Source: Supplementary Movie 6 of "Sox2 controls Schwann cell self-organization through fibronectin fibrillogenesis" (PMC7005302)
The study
The authors use the rat Schwann cell line RSC96, which has almost no detectable Sox2 protein, and derive clones that overexpress the transcription factor Sox2 by retroviral infection. They study how these cells behave and interact with the extracellular matrix, including the protein fibronectin.

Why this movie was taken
It shows Sox2-overexpressing clone 2 in knock-out serum replacement medium, which contains no fibronectin; plates for this medium were laminin-coated. Companion movies show wild-type cells and Sox2-overexpressing cells with fibronectin knocked out, in the same medium. Single panel, transmitted light, 10X objective, no fluorescent marker. Coloured lines, seen in the last frame, are tracks of individual cells added by software; each colour is one cell. Cells were tracked over the last 42 hours. The legend states one frame every 25 min for 72 h, but the methods say 85 h and the file has 317 frames, so the exact timing is unsure. No clock or scale bar is visible in the first and last frames.

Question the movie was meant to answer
How do these cells move and arrange themselves over time when the medium supplies no fibronectin?

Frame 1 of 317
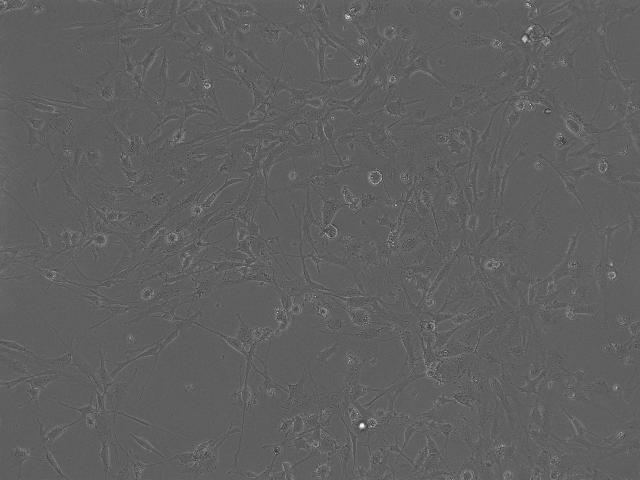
Schwann cells are the glia of peripheral nerve. After injury they dedifferentiate, re-express Sox2 and migrate together as cords that guide regrowing axons; in other work, Sox2 drives this sorting partly by relocalising N-cadherin to cell contacts. These RSC96 cells carry Sox2 by retroviral infection. They grip the dish through integrins, probably of the laminin-binding class at first, because laminin is the coating and the medium supplies no fibronectin. Any fibronectin matrix here would have to be secreted and assembled by the cells themselves, using integrin-linked actomyosin tension to pull it into fibrils. The experiment therefore asks whether Sox2-high cells can still organise and move with only what they make.

At the start the cells are already attached and spread, so laminin suffices for adhesion. Most are spindle-shaped or multipolar, sending long, thin processes toward neighbours. They form a loose, uneven network: in the denser middle, some neighbouring cells lie roughly parallel as streams, while toward the lower left single cells and short chains span bare substrate and meet at star-like nodes. Scattered rounded, phase-bright cells may be dividing, loosely attached or dying; one frame cannot tell. Neither can it show motility, nor whether the local alignment reflects deposited matrix, cell–cell contact or simply crowding.

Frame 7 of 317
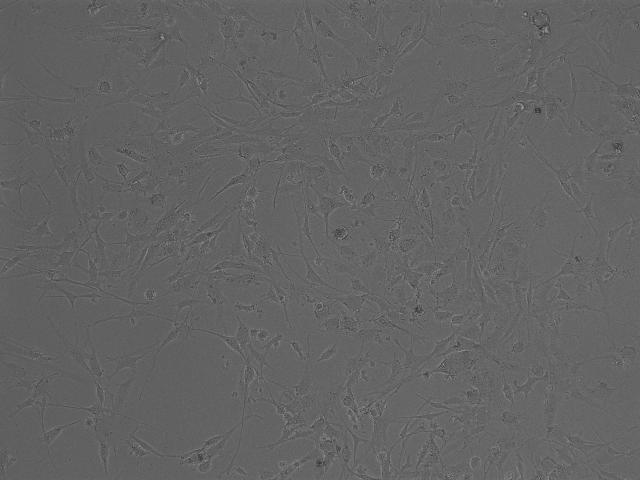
The cells are remodelling their shape faster than they rearrange as a population. In the left part of the denser region, two neighbours briefly round up side by side and then flatten again; by the end, elongated cell bodies lie where this compact clump was. Such spreading probably combines Rac-driven protrusion with new integrin adhesions, either as cells recover from plating or medium change or after division. No division can be followed clearly here. Near the lower edge, a cluster of phase-bright cells dims as some cells around it spread, but its core stays compact and granular. Halos fade across the whole field, so a focus shift exaggerates the loss of rounded cells.

The sparse network at the lower left largely holds: its star-like node and long bridging processes persist while individual cells change shape and shift locally. Cells are therefore motile without supplied fibronectin, but they show no clear common direction or new clustering. Whether they have begun depositing their own fibronectin cannot be seen.

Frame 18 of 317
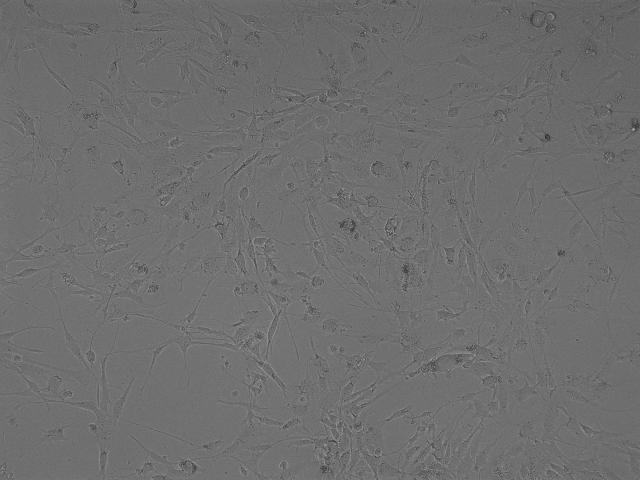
The Sox2-high cells keep swapping contacts within their network, and a few are starting to run side by side instead of touching only at their tips. In the sparse lower-left region, a cell bridging the gap shortens, becomes compact and then re-extends. By the end, several processes run nearly parallel from a node toward the denser cells. Below, toward the right, flatter cells draw into a thicker, compact strand. Cycles of protrusion, adhesion and actomyosin-driven retraction probably produce these changes, with cell–cell adhesion, perhaps through N-cadherin, holding cells that meet. At the left edge of the dense region, one long straight process extends and later shortens, which fits a cell pulling in its trailing end or losing an attachment.

These are local changes: open substrate remains, and no shared direction emerges. Tension along self-made fibronectin could also align these cells, but contact and pre-existing strands are sufficient explanations so far.

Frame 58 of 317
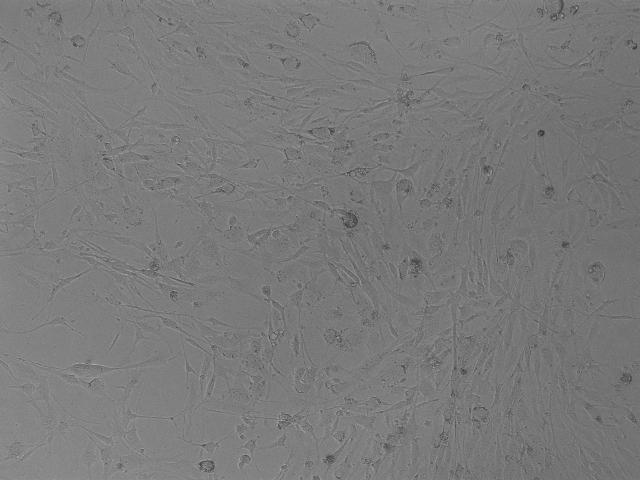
The Sox2-high cells now begin to share directions locally, so neighbours line up into streams without supplied fibronectin. In the lower right, elongated cells progressively pack side by side into a fan, and a long, taut strand crosses it by the end. Across the upper part, cells run along a different, more lateral axis, and a parallel bundle forms at the left. The alignment is therefore regional, with no single axis.

Earlier contacts prove temporary. The compact strand at the lower right rounds into a granular clump and then disperses, and the lower-left node comes apart as its cells are replaced by others, including a large bipolar cell. Cells probably align by contact guidance as crowding increases, through division or immigration, and N-cadherin may prolong contacts. Self-made fibronectin, pulled into fibrils along the cells' long axes, could also stabilise the streams, but matrix is invisible here and crowding alone could align spindle-shaped cells. A few dark, granular bodies in the centre barely move, perhaps dying cells or debris.

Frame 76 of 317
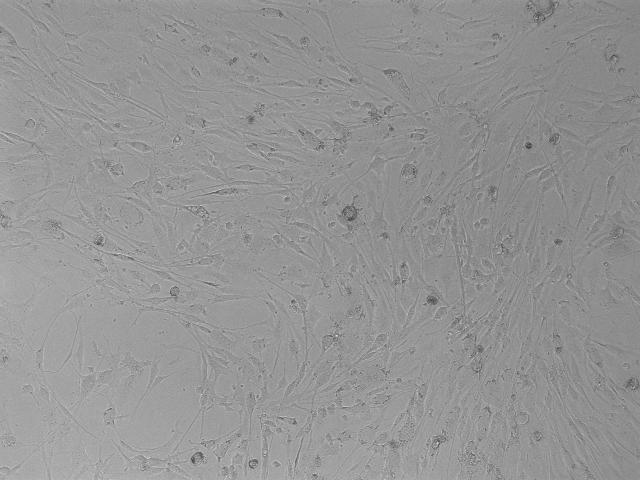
The Sox2-high cells are extending their streams, which have a common axis but not a common direction of travel. At the upper left, long cells now pack along one diagonal. Below and right of centre, the fan becomes denser, and oblique cells fill the zone where the lateral and steep streams meet.

Compact granular bodies shift along these axes: one that had sat in the centre moves a short way toward the lower fan, another at the right travels farther in the opposite direction, and one slides outward along the left bundle. They are either motile cells or dying cells carried by neighbours; the largest dark body in the centre stays put. Such two-way movement is expected when spindle cells align by contact, and oriented self-made fibronectin could guide them too, but no matrix is visible.

In the sparse lower left, the large bipolar cell appears to divide. It pulls in its arms and rounds up within about two frames, stays round for a few more, then roughens and resolves into two compact round cells side by side. Both later flatten onto the laminin as neighbours. The sequence fits mitosis with re-adhesion of the daughters, although chromosomes cannot be seen, and it means that division adds to the crowding. Open substrate persists there, so alignment remains strongest where cells are dense.

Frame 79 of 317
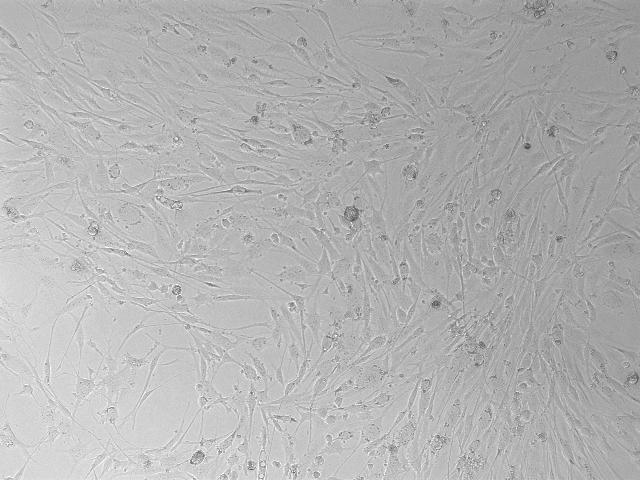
The Sox2-high cells are now moving from the dense stream into the open laminin, while the streams elsewhere keep their axes. At the lower-left border, one cell extends an arched process into the gap, then its elongated body appears along that process. A slender cell farther left slides its body away from the border, its long tail still reaching back toward the stream. In the middle of the gap, a branched cell also shifts its body away from the dense region and lengthens the process behind it.

This order, with protrusion first in one cell and drawn-out tails in the others, fits cells advancing on integrin adhesions while rear attachments release slowly. Free space probably biases movement outward, but N-cadherin contacts may hold the tails to neighbours. Laminin alone could support this short advance, so it does not reveal whether self-made fibronectin is involved. The illumination also brightens, making thin processes easier to see, so finer ones may not be new.

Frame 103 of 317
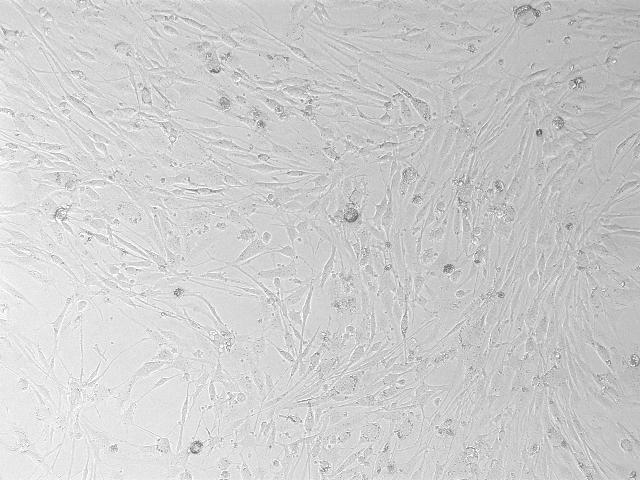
The Sox2-high cells keep strengthening their streams while the cells inside them continue to move, so the order is maintained dynamically rather than by cells locking in place. Below centre, loosely arranged cells line up into an oblique bundle that joins the steep right-hand stream. To its left, long processes from the diagonal stream come to converge on a common point.

Traffic still runs along the stream axes: a compact granular body in the upper stream slides toward the upper left, while another in the steep stream shifts upward. A large granular cell, tapered back into the lateral stream, holds its place where that stream meets the steep one, perhaps caught between conflicting guidance cues.

The outward advance I described at the lower left has not become sustained invasion: the arched border comes apart, a star-like node forms, and open substrate remains. Cell contacts probably compete with free space there. Self-made fibronectin could stabilise the streams, but crowding and contact guidance still suffice.

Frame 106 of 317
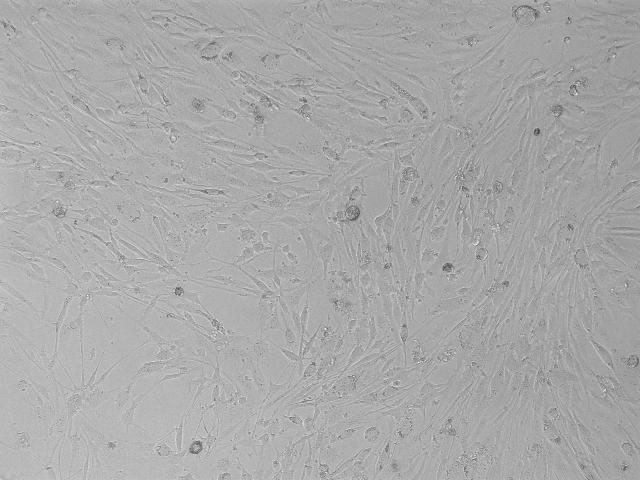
The Sox2-high cells keep their streams and lower-left node while individual cells move along them, so the architecture outlasts any one cell's position. From the border of the diagonal stream down to the node, one long, straight process stays in place. The rounded cell at its upper end slims, a swelling appears partway along the process, and then it flattens again. This could be a cell body travelling along the strand, its own process or a neighbour's, though its identity cannot be followed surely.

At the right edge of the gap, a spindle cell slides downward with a thin tail behind it, while a dark, elongated cell in the left bundle advances along the diagonal stream. Pre-existing processes probably act as tracks, with N-cadherin and laminin-bound integrins sharing the load. Self-made fibronectin could coat these strands, but nothing here requires it. The illumination dims, so faded thin processes are not evidence of retraction.

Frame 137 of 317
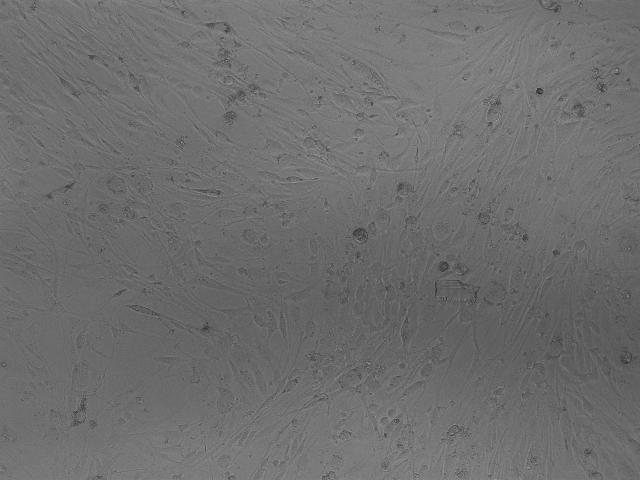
The Sox2-high cells keep their streams while travelling along them, and one shows that they can reverse. In the steep stream, a granular cell elongates along the local axis and advances quickly toward the junction with the upper stream. It then stalls, becomes more compact and backs part of the way down, probably by switching its leading end where guidance cues conflict.

In the lower-left gap, a rounded cell extends a long process away from the dense region, and its body appears to follow as the process shortens. Its rounding was therefore reversible, at least if this is one cell throughout. The star-like node is no longer recognisable, though dimmer, uneven illumination hides thin processes; spindle cells now stretch along the border above.

Granular bodies gather in a short column across the upper stream, perhaps dying cells trapped together or adhesive live ones. Several dark bodies elsewhere barely move. Self-made fibronectin could guide this traffic, but laminin adhesion and contact guidance still suffice.

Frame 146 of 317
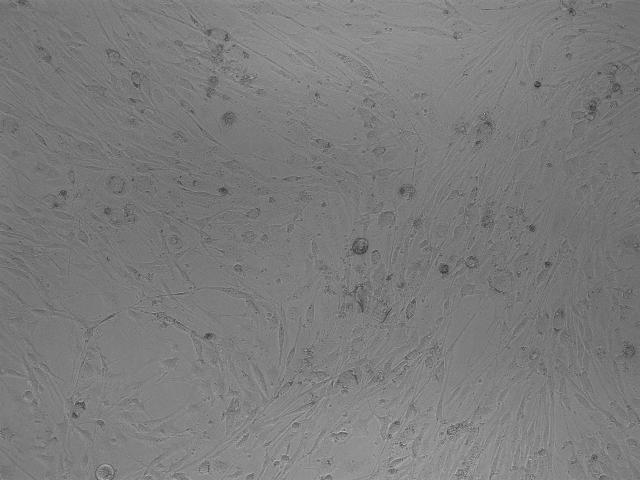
The Sox2-high cells reorganise the sparse edge into a suspended-looking network while the dense streams keep their axes. In the lower-left gap, a node joined by several taut strands becomes clear again, and an arched strand links it to cells nearer the centre. Brighter light helps reveal it, so part may have been there all along. Just below the arch, an elongated cell slides toward a dark body that barely moves. Contractile cells pulling on shared contacts would straighten strands and leave rounded gaps; laminin adhesion suffices for this.

Within the left-hand streams, several dark spindle cells shorten into compact bodies, probably pausing, preparing to divide or dying. A rounded cell also appears at the lower edge, without visible division. The granular column loosens, so its members were not firmly bound.

An angular, apparently non-cellular fragment turns and travels leftward through the centre while nearby rounded cells hardly shift. Cells beneath may be dragging it, but loose drift is possible.

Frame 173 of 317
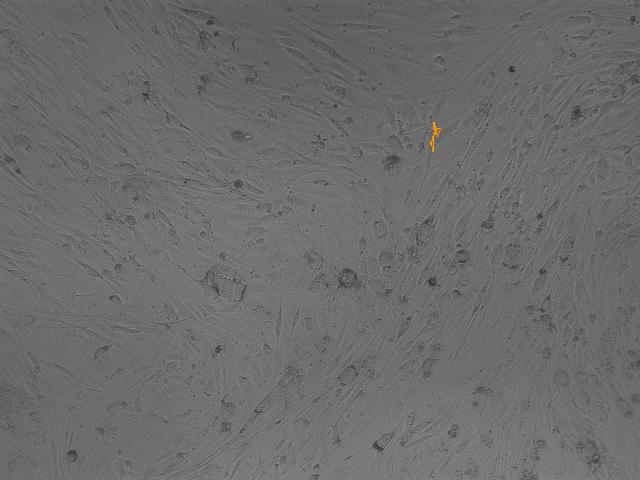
The Sox2-high cells are migrating in both directions through the steep stream and its junction with the upper stream. A granular cell descends steadily, changing from rounded to elongated as it enters the narrow space between neighbours. Close by, a large rounded granular cell moves the other way, then slips partly back. The first software track, on a cell beside it, builds into a short, jagged line along the local axis: contact guidance probably restricts this cell's direction, while crowding limits its net progress.

In the lower-left gap, the taut node comes apart and lateral processes span its upper side, though dimmer light hides fine strands. A dark cell there stretches, sends a thin process ahead of it away from the dense streams, draws its body along that process and rounds up, without visible division. This is protrusion first and body second, with adhesion to laminin probably holding the leading tip.

The fragment's sudden jump while nearby cells hardly move now favours loose drift over cellular dragging. Laminin adhesion and cell contacts still suffice; any self-made fibronectin remains invisible.

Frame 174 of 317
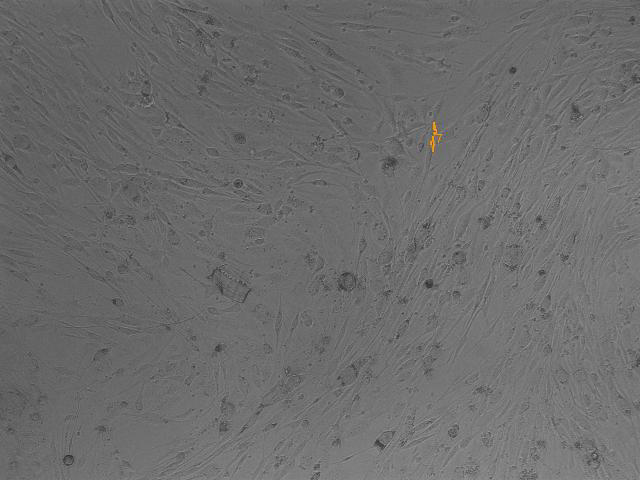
The Sox2-high cells hold their streams across this single frame step, so the diagonal, lateral and steep axes all persist while individual cells make only small adjustments. The tracked cell near the junction of the upper and steep streams shifts slightly back along the local axis and adds nothing to its path, so it stays within the same narrow span. Neighbours probably still confine it, so its protrusion and retraction yield little net travel.

In the left-hand stream, spindle bodies and their edges look clearer and a few outlines change, but the focus appears to have shifted, so this is not evidence of new spreading or tighter alignment. The long, thin strand along the upper side of the lower-left gap remains in place, showing that this contact or process outlasts the step. The loose fragment shifts slightly again. Nothing here separates self-made fibronectin from laminin adhesion and contact guidance as the source of the order.

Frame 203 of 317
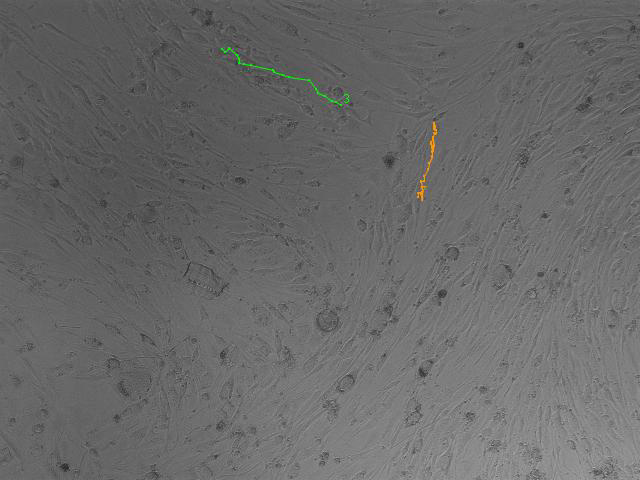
The Sox2-high cells are now making longer runs along their streams, so their order does not trap them. The tracked cell near the junction first jitters within its narrow span, then descends quickly along the steep stream's axis before jittering again. This weakens my suggestion that crowding allows it little net travel: it seems to pause until neighbours yield or a stable leading end forms. A newly tracked cell in the upper stream wavers briefly, then travels more persistently toward the junction, mostly along its neighbours' axis.

In the lower-left gap, a large granular cell enters from the edge and crosses inward beside a newly clear star-like node, so free space does not draw every cell outward. At the lower right, long parallel cells form a more continuous sweep, which fits contact-guided packing.

Sustained migration thus needs no supplied fibronectin. Laminin adhesion could provide grip, while cell-made fibronectin could support longer runs, but these tracks alone cannot separate them.

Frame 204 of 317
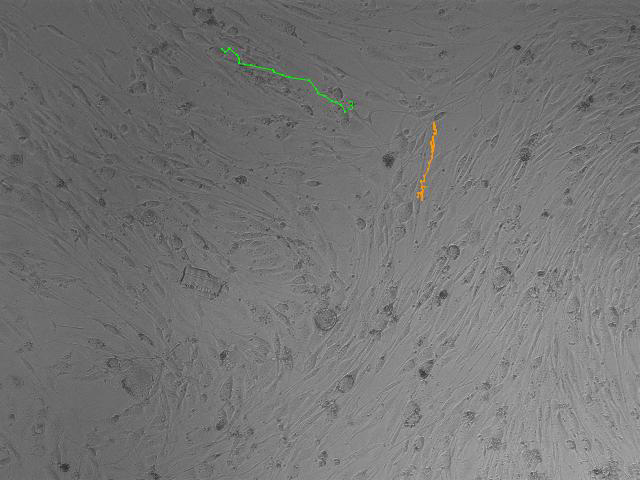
The Sox2-high cells hold their streams across this single frame step, while the two tracked cells differ in progress. The cell in the upper stream takes another short step toward the junction, continuing its run. The cell in the steep stream stays almost where it was, still in its pause. Neighbours sharing the same medium and laminin can therefore be in different phases of movement, which points to local control, probably by the stability of each cell's leading end and the space its neighbours leave, rather than a field-wide cue.

In the lower-left gap, the large granular cell remains beside the star-like node, with little further advance. Spindle edges and granular bodies in the steep stream look sharper, but brighter light and probably a focus shift explain this, so it is not evidence of tighter packing or new matrix. The step cannot separate self-made fibronectin from laminin adhesion and contact guidance.

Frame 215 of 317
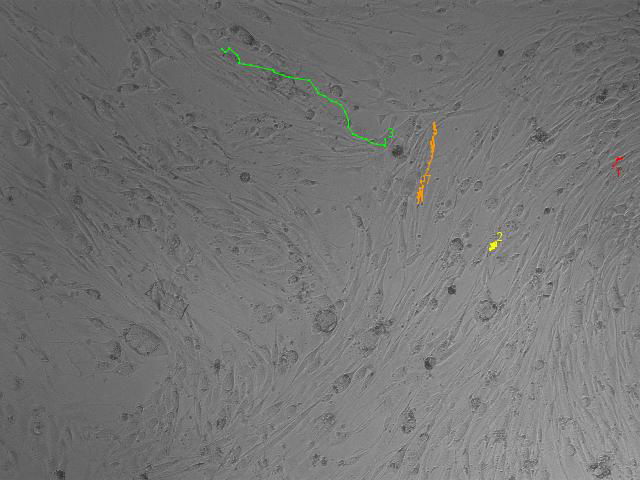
The Sox2-high cells can change streams as well as travel along them. The tracked cell in the upper stream turns briefly downward, then runs laterally into the junction and reaches a nearly stationary dark body. It probably stabilises a new leading end where differently aligned neighbours offer competing cues. The tracked cell in the steep stream only shuffles up and down, while a newly tracked cell deeper in that stream jitters almost in place. Another near the right edge takes only a few short steps, too few to judge. Persistence therefore varies greatly between cells.

Below the jittering cell, a large granular cell descends steadily along the stream with a tapered rear, beside a smooth, rounded gap between cells. Rear contacts probably release slowly as it advances. In the lower-left gap, the large granular cell shifts toward the left stream and becomes a clear oval, while the star-like node is no longer distinct.

Laminin adhesion and contact guidance can still explain this; the tracks cannot reveal whether self-made fibronectin adds further guidance.

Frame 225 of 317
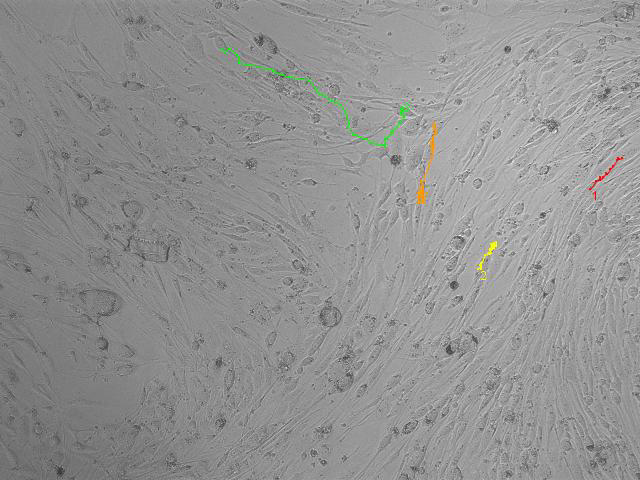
The Sox2-high cells alternate between holding position and directed runs. The cell deeper in the steep stream, which only jittered before, now advances down the local axis in uneven steps. The cell near the right edge does the same along its own diagonal, pausing partway. The cell at the junction turns sharply away from the dark body, climbs quickly toward the upper strands, then slows and dithers there. Contact with that body may have destabilised its leading edge, as in contact inhibition of locomotion, but competing neighbours could also redirect it. The fourth tracked cell still shuffles in place, so no field-wide signal starts these runs.

The large granular cell descending the steep stream meets a dark body moving up toward it, and they end touching; adhesion or crowding could hold them. In the lower-left gap, the large oval cell slides outward.

Longer, axis-aligned runs would fit guidance by self-made fibronectin, but laminin adhesion and neighbour contacts remain sufficient.

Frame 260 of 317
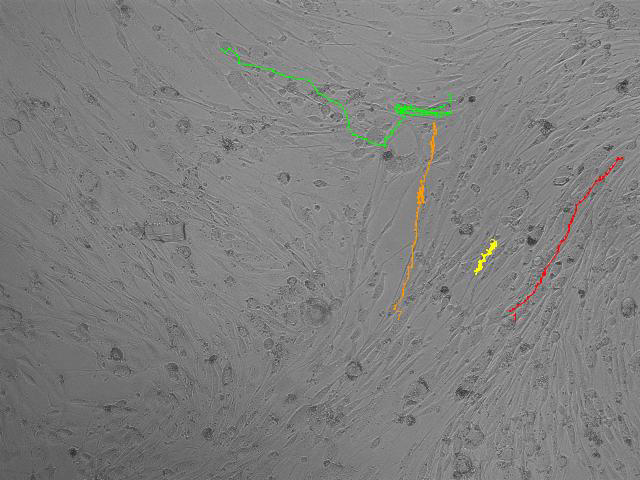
The Sox2-high cells follow the same stream axes in two ways: some make long one-way runs, while others shuttle. The cell from near the right edge descends persistently, and its path bends with its neighbours' alignment. The cell that had shuffled in the steep stream advances, pauses briefly, then runs far down the local axis, so its confinement was temporary. By contrast, the cell at the junction sweeps along the lateral strands, returns and goes out again over nearly the same path, and the cell deeper in the steep stream moves back and forth over a short span, so its earlier descent was one leg of this shuttling.

The streams probably supply an axis, while each cell's own Rac–Rho polarity sets direction and persistence; blocked neighbours or contacts at the ends may trigger reversal. Repeated use of one path fits a stable physical track, either neighbouring processes or self-made fibronectin, but the matrix remains invisible. In the lower-left gap, the large oval cell keeps moving outward, flattens and becomes more granular as it crosses the left stream, and leaves the field around frame 237. It had entered from that same side, so it too reversed direction.

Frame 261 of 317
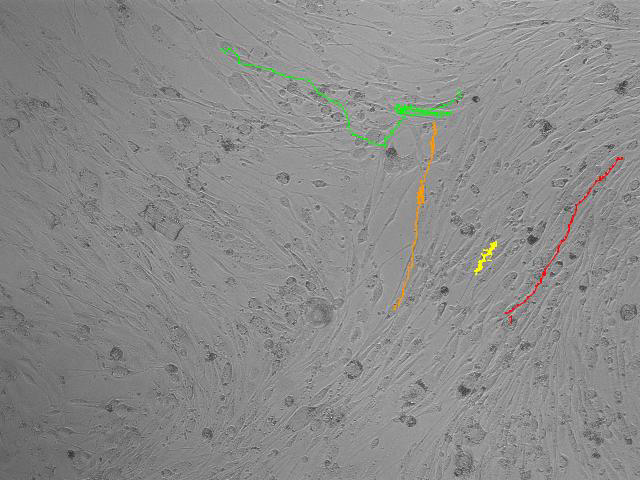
The Sox2-high cells hold their streams across this single frame step, and the shuttling cell at the junction goes slightly past its repeated path. Its track now reaches a little farther outward, bending up along the curved upper strands, so the shuttle has no fixed end point. It probably reverses where its leading end loses stability, and this time that end seems to hold a little longer. The cell deeper in the steep stream stays within its short span, while the cell on the right-hand diagonal makes only a small adjustment at the lower end of its run.

In the left-hand stream, cells keep their diagonal axis and nearly their places while the angular fragment swings sharply around among them. This again fits loose material shifting over the cells rather than being pulled by them. Some cell outlines look sharper, but a focus change could explain that. Nothing in this step separates self-made fibronectin from laminin adhesion and contact guidance.

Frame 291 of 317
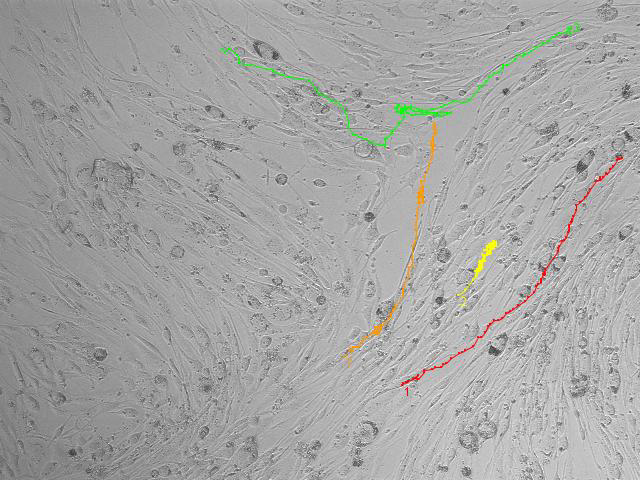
The Sox2-high cells can break out of shuttling into persistent runs. The cell at the junction leaves its repeated path and travels far along the curved upper strands. The shuttling cell deeper in the steep stream turns back and forth again, then passes its earlier lower limit late in the interval, so that limit was not a fixed barrier. A longer-lived leading end, or a neighbour yielding, could cause either escape.

The two long-running cells below curve with the streams toward the lower left. One pauses while a large granular cell comes up the same path, then both continue past each other; another granular body ascends near the right-hand runner. Cell contact may therefore slow migration without fixing its direction, and adhesion remains loose enough for exchange.

The bends match neighbours' alignment, which favours contact guidance. Self-made fibronectin aligned with those cells would predict the same paths, so only the knockout comparison can test its role.

